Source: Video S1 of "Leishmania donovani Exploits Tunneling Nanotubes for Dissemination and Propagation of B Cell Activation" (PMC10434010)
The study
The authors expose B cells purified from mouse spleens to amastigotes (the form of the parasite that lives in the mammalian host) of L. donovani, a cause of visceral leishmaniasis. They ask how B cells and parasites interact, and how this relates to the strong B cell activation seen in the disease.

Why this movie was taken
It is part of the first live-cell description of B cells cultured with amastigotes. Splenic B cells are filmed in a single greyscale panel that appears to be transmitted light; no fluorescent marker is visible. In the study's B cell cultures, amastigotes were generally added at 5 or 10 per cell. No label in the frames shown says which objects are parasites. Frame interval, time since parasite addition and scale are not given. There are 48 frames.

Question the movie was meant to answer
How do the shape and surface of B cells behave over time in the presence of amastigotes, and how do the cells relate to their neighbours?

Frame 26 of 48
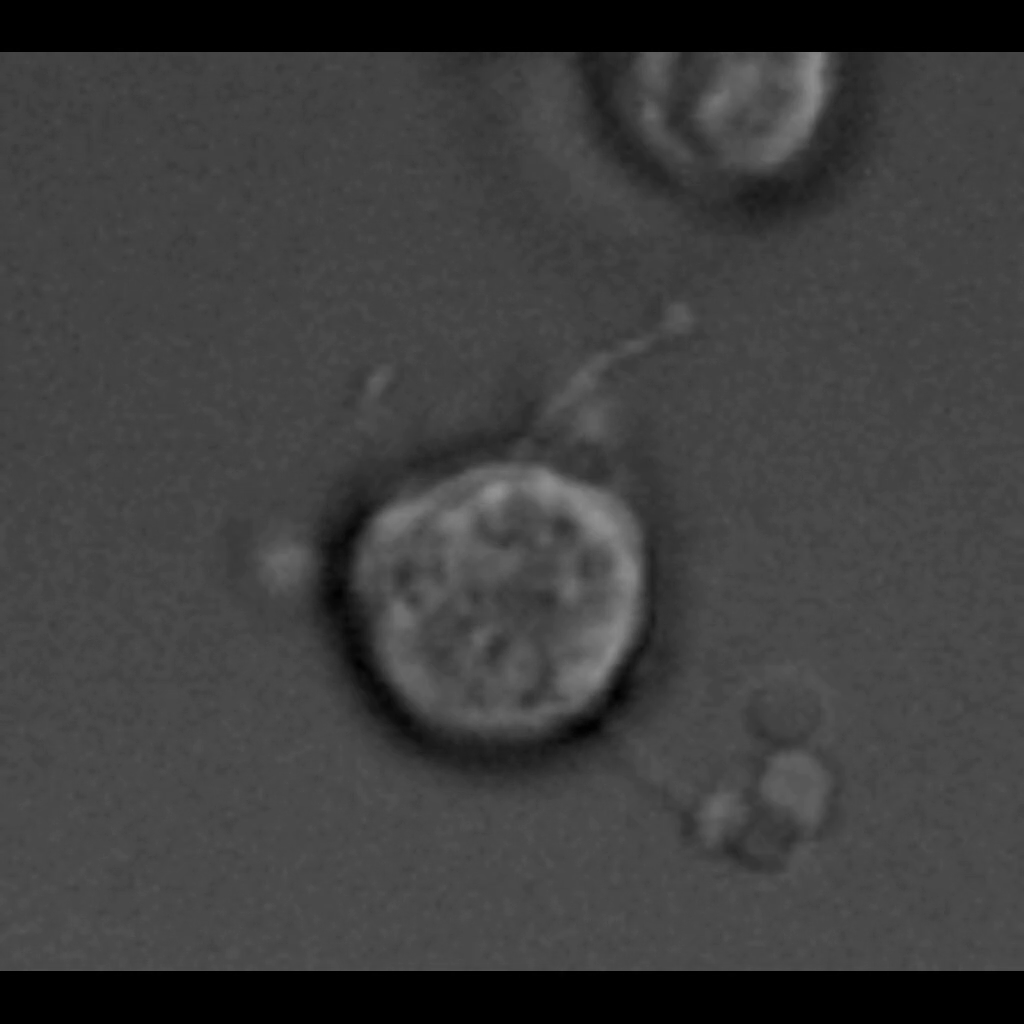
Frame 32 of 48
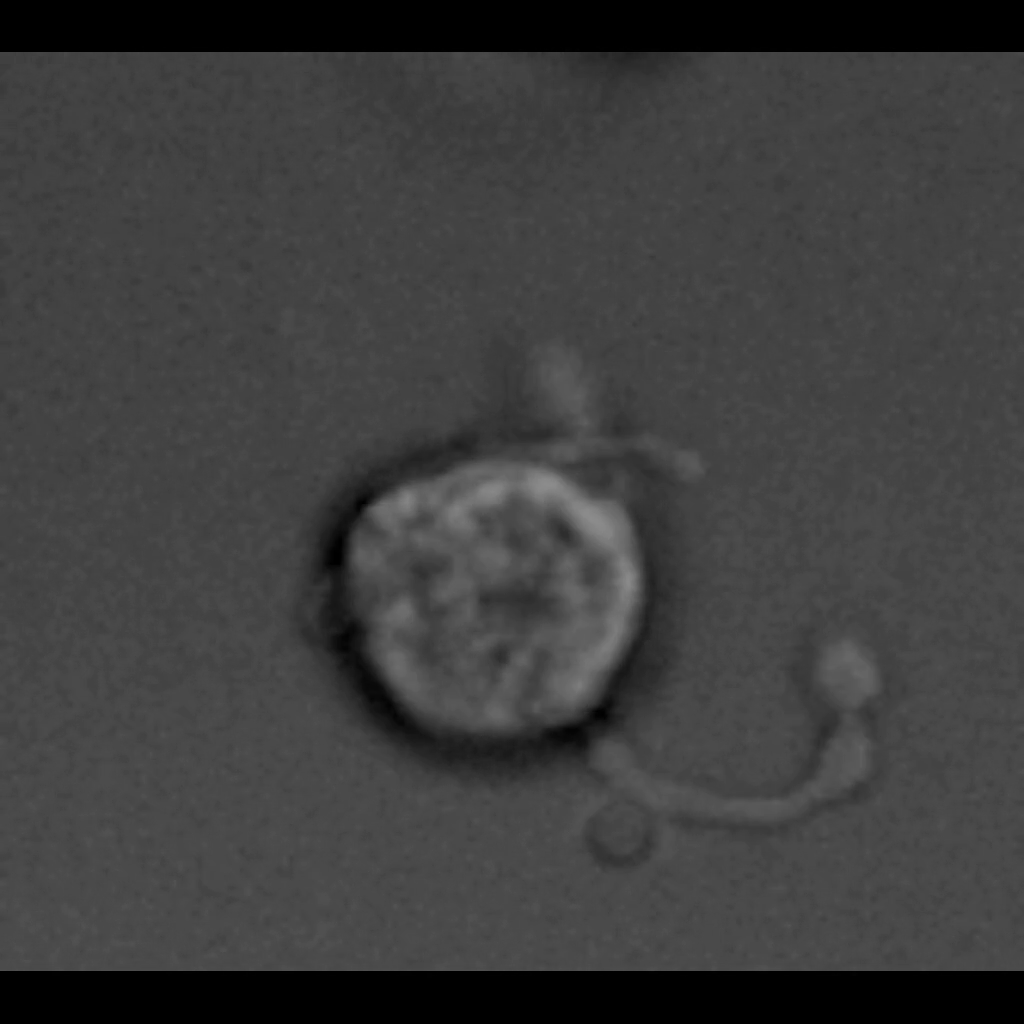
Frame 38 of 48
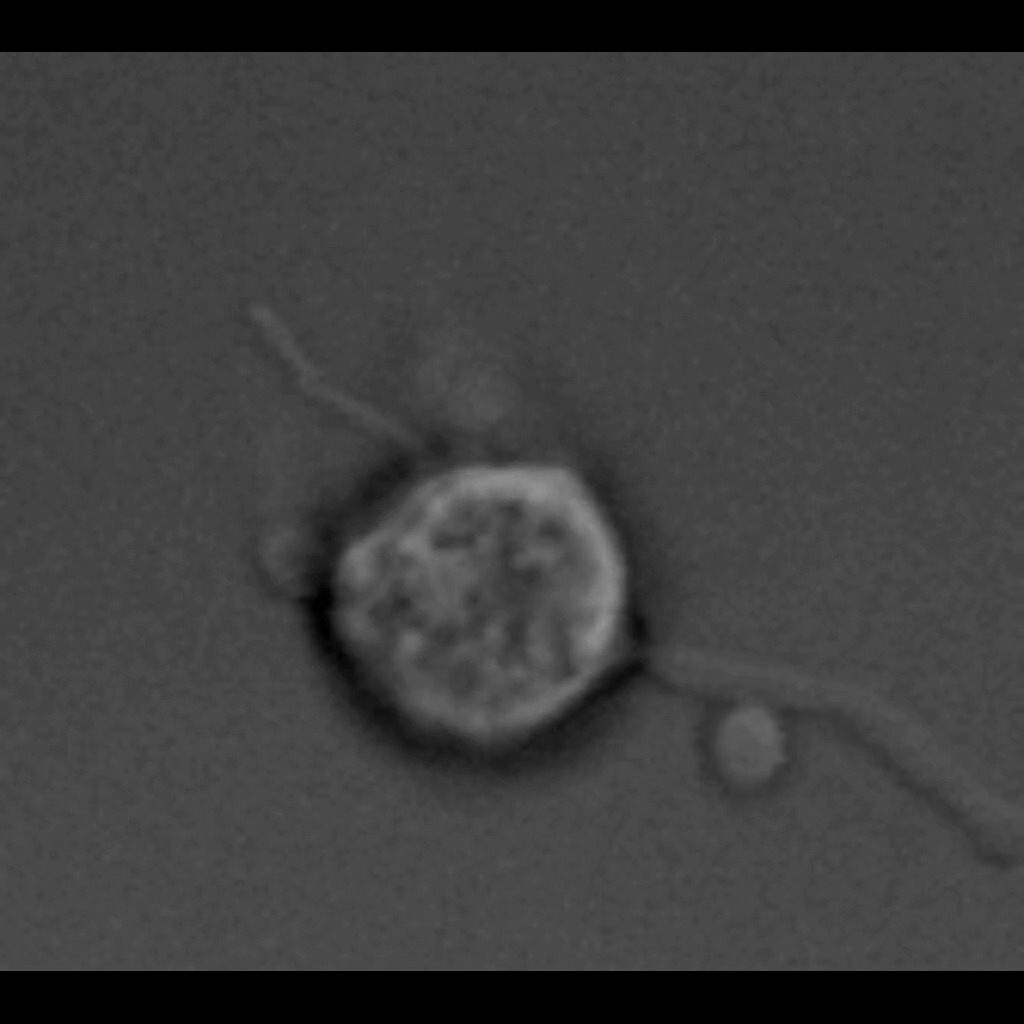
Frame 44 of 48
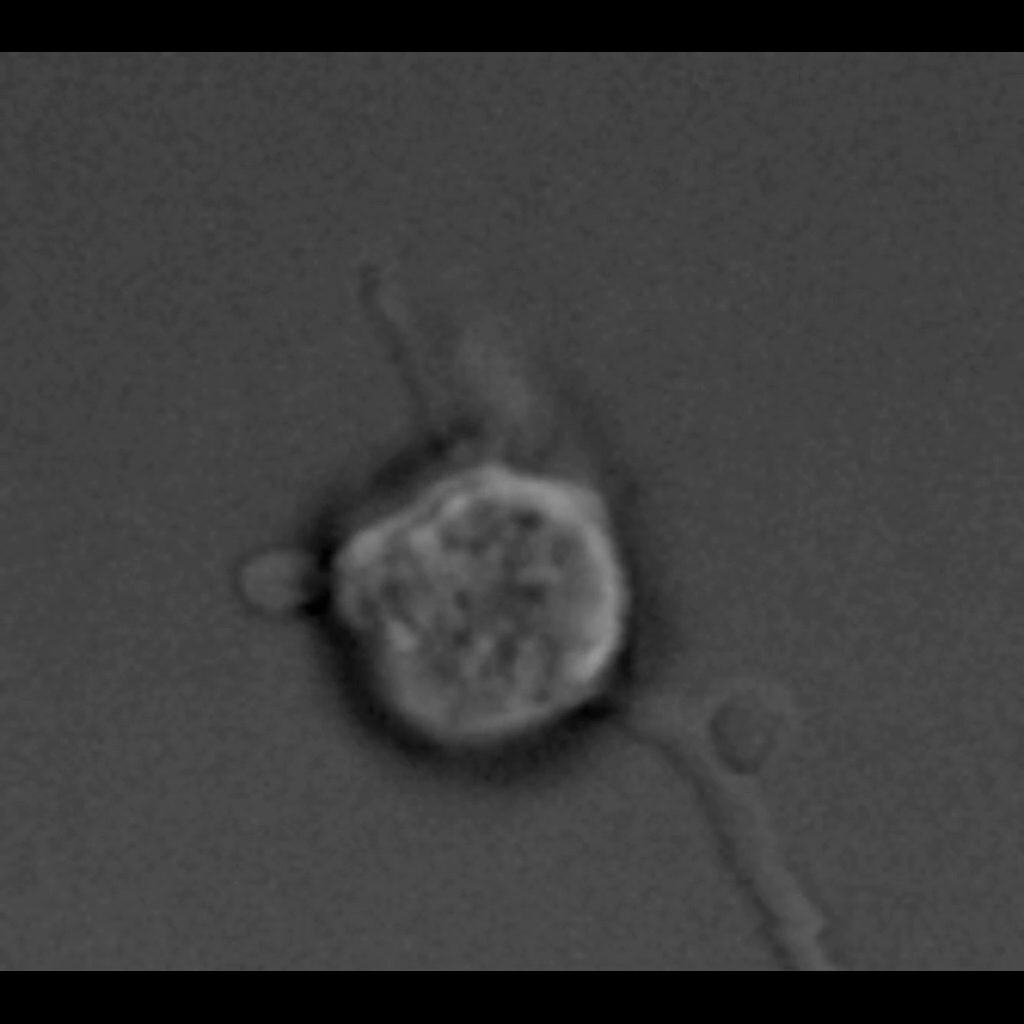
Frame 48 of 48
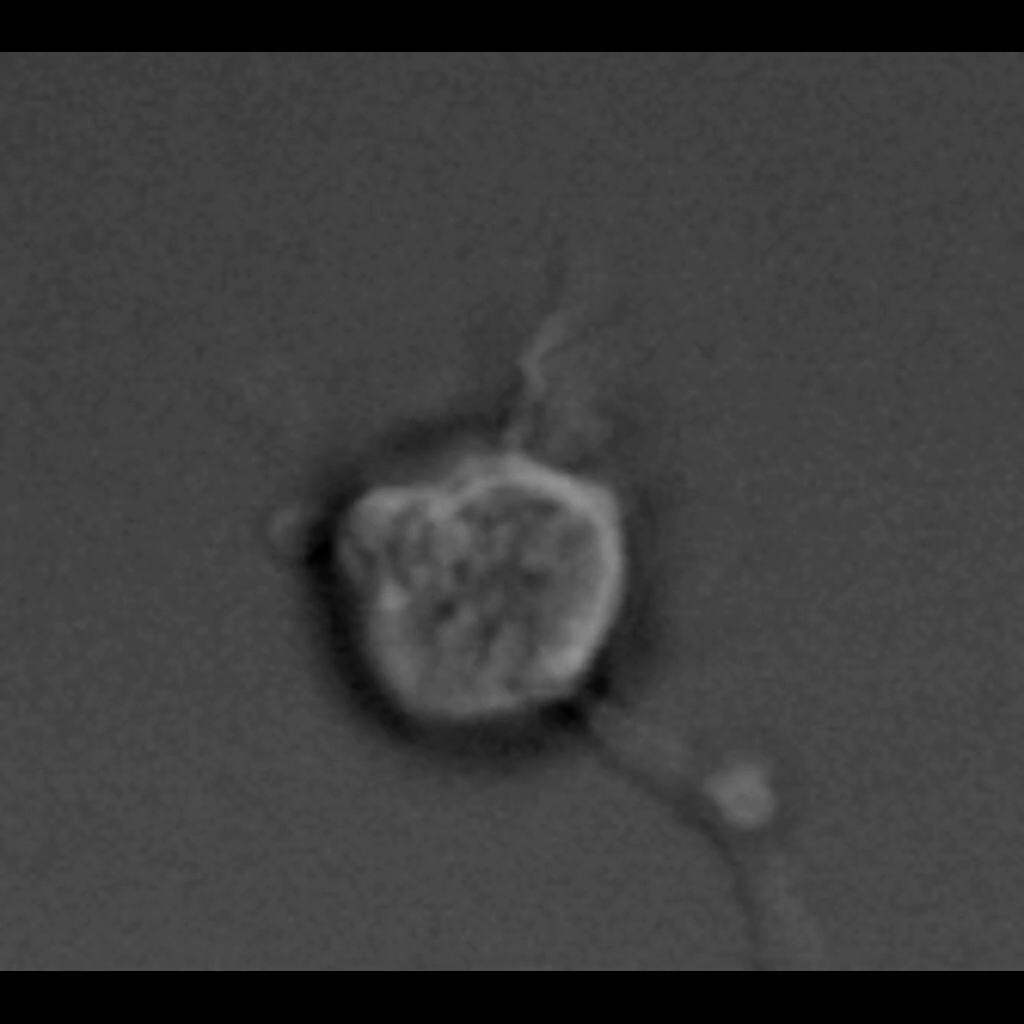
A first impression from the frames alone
A round body moves outward from the root and changes sides of the shaft. Seen: the body sits close to the root in 32-35, is clearly farther out by 37-43 and farthest in 45-46, then lies slightly closer in 48. By eye its distance from the root more than doubles. It also appears below the shaft in 32-35, above it in 37, below in 38 and 41, on it in 39 and on the other side from 42. Its size stays broadly similar. Inference: it could be the fork's short arm lengthening on an unseen tether, a bulb whose attachment slides along the tube, or a bound particle, including an amastigote, carried outward. The last would be movement away from the cell body, unlike the inward transport often described on filopodia. My notes left the attachment unresolved and did not separate the outward trend from rocking.

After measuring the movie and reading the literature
Bead beside B-cell arm shifts outward once
In one mouse B cell, a small round bead beside a long arm ends up farther from the cell and on the other side of the arm, mostly through one large shift between two frames rather than a steady glide, and what the bead is and how it is attached cannot be told from this unlabelled movie.

The tests that would say what this body is cannot be run: there is no parasite label, membrane stain, z-stack, scale or frame interval, and the one tether test was inconclusive. Everything below rests on one body on one cell.

A splenic B cell, filmed in a study of Leishmania amastigotes, carries a thick flexible arm. Late in the movie a pale round body lies beside this arm. The first reader saw it move outward and change sides.

The displacement is seen. Mean distance from the root is 75 px in frames 32-35, 110 in 36-44 and 182 in 45-48, and distance from the cell centre rises in parallel. The side changes are there too. It is not a steady journey: position along the shaft is flat through 36-44, 1 of 16 frame steps (44-45) adds about 100 px, and the body then moves back in all 3 remaining steps. The chosen window also begins near a minimum, because bodies on this arm lay 155-166 px out in frames 26-28 and 85 px in 29. I cannot show that these are the same body, or that it is the same body across 44-45.

Earlier frames offer an ordinary identity. From frame 13 the arm forks, and the short branch, continuous with the root, ends in a bulb. In 23-31 the arm breaks into beads and then smooths. In five frames the body's rim is 82-96 px, like six readings of these bulbs (82-99 px), although in other frames it reads 52-68 px. I favour a bulb of the B cell's own membrane, as an inference.

How it is attached stays open. A fork branch would have to double its earlier length of 68-103 px to reach 206 px, and sharpness does not follow distance, which speaks against a simple swing in depth. The body stays within 64 px of the shaft in 17 of 17 frames, which suits a bead sitting on the shaft, yet its flat stretch and return do not suit steady sliding. Ridges between cell and body appeared in 4 of 7 frames, but the controls barely passed and the arm's halo overlaps. An attached amastigote is less likely, but not excluded.

None of five other movies showed an equivalent in sampled frames, which is a weak test. In the passages read, the source paper cites this video for long protrusions, and shows parasites on protrusions in fixed, labelled cells. Beaded membrane strings are known from dying monocytes. What is left is one bead with irregular motion and unknown cause; outward carriage of a parasite is not shown.

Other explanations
(1) Side bead with attachment shifting along the shaft, about 30% (included in the 75% above). For: gap to the shaft is 41-57 px in 42-48 and at most 64 px in all 17 frames, consistent by eye with contact; the branch would have to double its length. Against: flat position in 36-44, one dominant jump, return inward in 46-48.
(2) Bound particle or amastigote, about 15%. For: amastigotes were presumably present; the paper's Fig. 2e shows labelled ones on protrusions; the apparent contact with the shaft fits equally. Against: smooth and pale like the cell's own bulbs, no internal structure seen. No label, so untested.
(3) A different bead taking over at 35-36 or 44-45, about 10%. For: contrast and side flip at 35-36, 95 px jump at 44-45, interval unknown. Against: only one such body is seen beside the shaft in each frame of 32-48.
(4) Cell drift or stage motion: rejected; root and cell-centre distances agree.
(5) Apoptotic beaded protrusion: a possible cell state behind the bulbs, not a separate reading of the movement. The paper reports lower viability after parasite exposure; no cell disassembly is seen in 48 frames; untested without a viability dye.

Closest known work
Nearest opened: PMC4490561 (passages): dying THP-1 monocytes filmed by DIC extend membrane strings with beads; apoptopodia can become beaded within 10 min, and drugs make Jurkat T cells do it. Same: a membrane arm turning into a bead string. Differs: cell type and induced apoptosis. Left as new: one bead beside a B cell arm ending farther out and on the other side, N = 1, cause unknown.
PMC10434010 (source, opened): amastigotes on B cell protrusions in fixed images, gliding proposed; no tracking of an unlabelled bulb found.
Abstracts only: PMC7018976 (model of beaded nanotubes); PMC6334941 (theory of an enclosed solid body moving along a tether); PMC2518865 (virus particles on protrusions, retrograde, far smaller); PMC10585809 (macrophage filopodial tip vesicles).

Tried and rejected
Drift (root and cell-centre distances agree). Steady glide (flat in 36-44; one dominant step). My earlier draft named two sudden shifts; withdrawn, because the 35-36 step (38 px along shaft, 7 px from root) is within the scatter of 32-35. Pure depth swing (focus proxies do not follow distance; not excluded, no z calibration). Tether ridge test: wide-window controls on visible threads 4.5 and 6.0 against an empty 99% level of 2.5, but in the detrended narrow version used between cell and body the bright controls were only 2.1 against 2.0, so neither its 4 positives nor its 3 negatives are secure. The left-side bulb was viewed as a comparison but not measured. Micrometres and speed not attempted: no scale or interval.

